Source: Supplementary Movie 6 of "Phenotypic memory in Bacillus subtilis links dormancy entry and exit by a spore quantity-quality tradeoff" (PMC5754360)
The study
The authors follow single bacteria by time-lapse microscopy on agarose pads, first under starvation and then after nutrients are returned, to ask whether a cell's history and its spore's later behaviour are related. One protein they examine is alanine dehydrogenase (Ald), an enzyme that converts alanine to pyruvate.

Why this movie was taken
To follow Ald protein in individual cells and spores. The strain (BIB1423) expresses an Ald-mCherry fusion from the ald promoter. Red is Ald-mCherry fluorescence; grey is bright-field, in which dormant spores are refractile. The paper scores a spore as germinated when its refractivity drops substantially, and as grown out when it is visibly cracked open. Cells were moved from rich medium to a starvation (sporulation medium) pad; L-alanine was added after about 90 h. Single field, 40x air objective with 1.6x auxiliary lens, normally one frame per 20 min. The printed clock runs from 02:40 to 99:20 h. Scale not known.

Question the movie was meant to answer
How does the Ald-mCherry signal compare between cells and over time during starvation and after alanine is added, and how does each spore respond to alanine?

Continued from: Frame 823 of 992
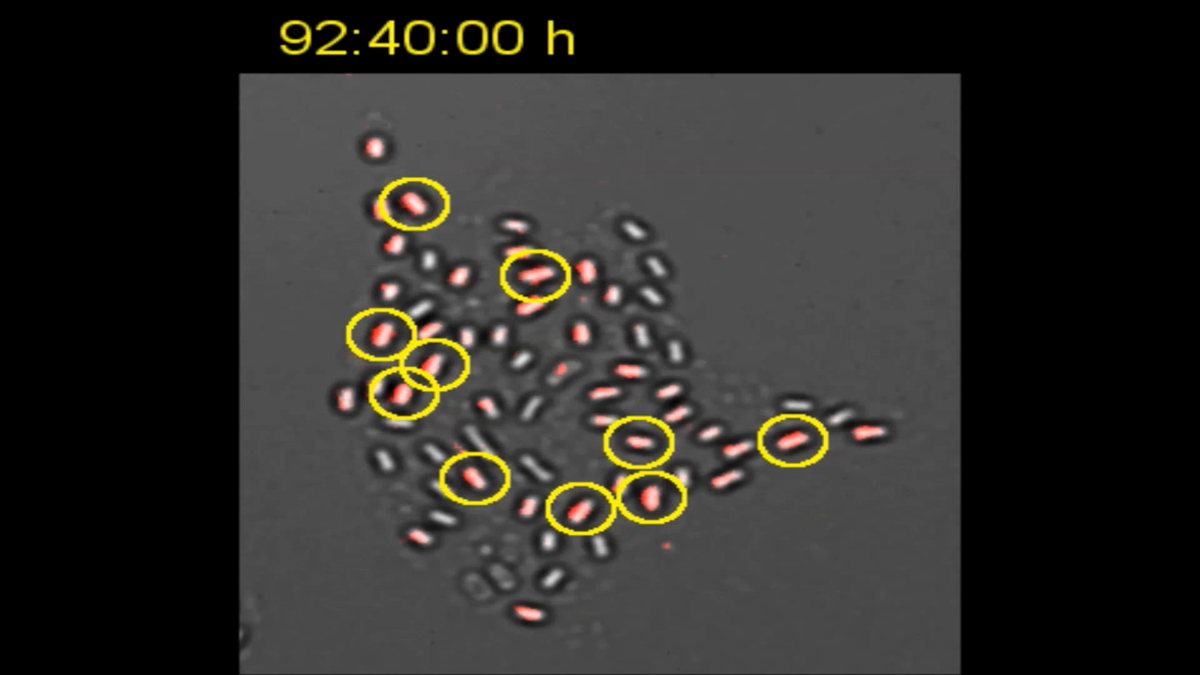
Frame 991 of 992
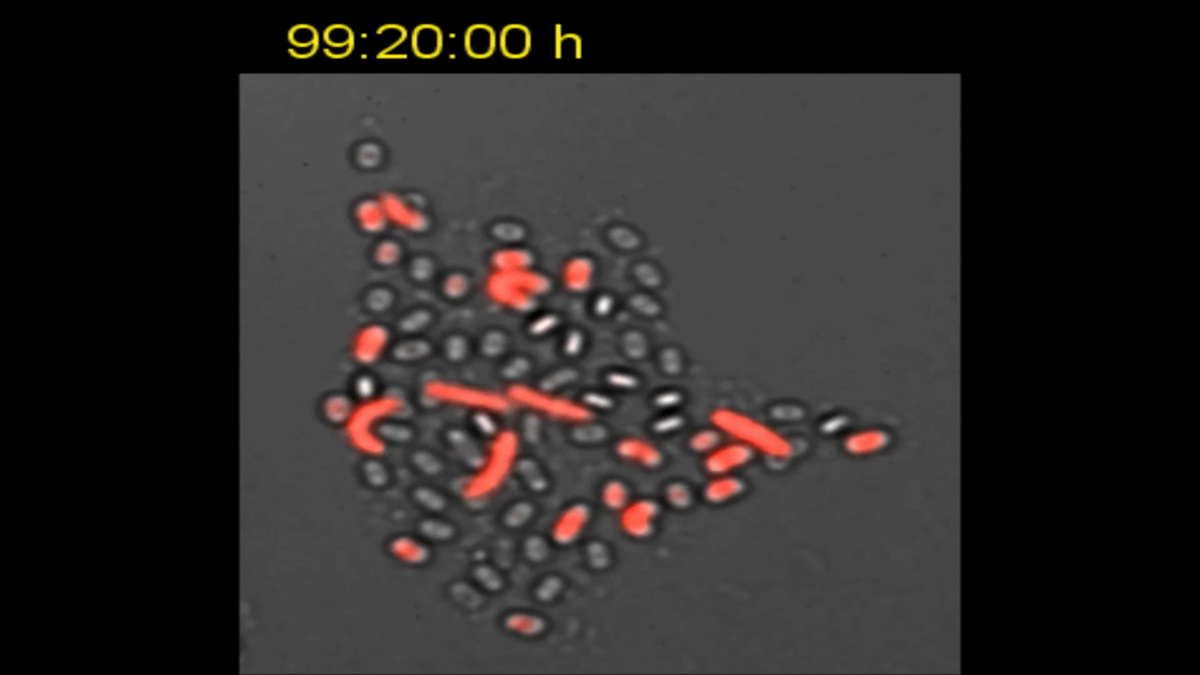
Alanine has separated germination from outgrowth. By 93:00, one frame after the last starved image, 41 of 62 dormant spores have lost refractility, as expected if germinant receptors triggered dipicolinic acid release and rehydration; 49 have by 94:40. Ald makes little difference: 20 of the 32 Ald-richer spores and 21 of the 30 Ald-poorer ones respond by 93:00, including most late spores of the outer right chain and lower colony. All ten ringed spores are in this first group, but so are 31 others. Three stragglers germinate from 95:00 to 99:00. Ten stay refractile, several of them Ald-tinted and right of centre, so high stored Ald is neither needed nor sufficient for germination.

Outgrowth follows Ald much more closely. Ald-mCherry rises from about 94:00, first in Ald-rich spores, and by 99:20 roughly twenty of the Ald-richer germinated spores are strongly Ald-bright, against about one Ald-poorer spore. Ringed spores lead: the first is a rod by 97:00 and has divided by 99:20, with pale, apparently empty coats beside some. Most Ald-poor spores stay dark ovals, as do a few tinted ones, including the topmost.

Stored Ald probably fuels pyruvate production, supporting fresh synthesis that alanine further induces, although spore quality could contribute. The rings therefore mark early outgrowth better than early germination. Even dormant spores lose tint together at 93:00, so that drop is probably a display change.

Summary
Ald lets *B. subtilis* turn alanine into pyruvate, and a spore can carry this enzyme through dormancy. From 02:40 h one short Ald-rich chain grew on residual nutrients. Ald-mCherry dipped around 04:00, then recovered. Near 09:20 the lineage split: plump, Ald-rich cells slowed and began probable sporulation, while slender relatives kept dividing and later faded. Forespores became refractile from about 11:20 to 12:00, and many lay between Ald-rich mother-cell lobes by 16:00. Mother-cell lysis, from about 19:20 to 41:20, released spores that kept graded Ald tints. Some Ald-poor cells sporulated late, mostly from 30:00 to 41:20, giving nearly untinted spores. The spores then stayed dormant, apart from a late spore that dulled at about 42:00 and a curved, Ald-tinted one that dulled at about 64:00. After alanine, two-thirds had lost refractility by 93:00 and about four-fifths by 94:40. By 99:20 a mainly Ald-rich subset was strongly Ald-bright and several had become rods, whereas most Ald-poor spores remained dark ovals. Stored Ald probably helps restart metabolism, and the brightening suggests new Ald synthesis.

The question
Mostly answered. Ald begins high in all cells, diverges by 20:20, and persists as graded spore stores (69:00); near-saturation early and refractility later prevent firm ranking. Germination was fast and nearly independent of Ald: 20 of 32 Ald-richer and 21 of 30 Ald-poorer spores had responded by 93:00, and ten were still refractile at 99:20, several of them Ald-tinted. High Ald is therefore neither required nor sufficient for germination. Outgrowth tracks Ald better: roughly twenty of the Ald-richer spores brightened, the ringed ones leading and elongating from about 97:00, against about one Ald-poorer spore. Some tinted spores stalled too. This agrees with other work that treats Ald as a limited resource passed to spores that controls their revival by alanine (PMC7784978). Because the spores that matured after about 29 h were all nearly untinted, Ald and timing are tangled here and this movie alone leaves causation unproven. The exact time of alanine addition is not shown, and 20-minute frames do not resolve the first wave.

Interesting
First, most remaining dormant spores at 99:20 (seven of ten) form a loose group right of centre, and several were Ald-tinted. They may share a lineage or local history that lowers germinant-receptor levels, or simply receive less alanine. I am confident of the group, not its cause. Tracing pedigrees, tagging GerA and adding more alanine would help separate these.

Second, several plump, Ald-rich cells without visible spores vanished abruptly, mainly between 16:20 and 28:20. One had carried a pale tip since 08:40 that never became refractile. This could be failed sporulation, a killing toxin or prophage lysis. Abrupt loss is clear, rupture likely and its trigger unknown. A membrane-integrity dye, sporulation-stage reporters and toxin or prophage deletions would test these.

Third, the late sporulation wave followed widespread lysis. Dead siblings may have fed Ald-poor survivors, although slow starvation alone could explain the timing. I hold this as a guess. Microfluidic washing, lysate addition or autolysin mutants, with a sporulation reporter, would test it.

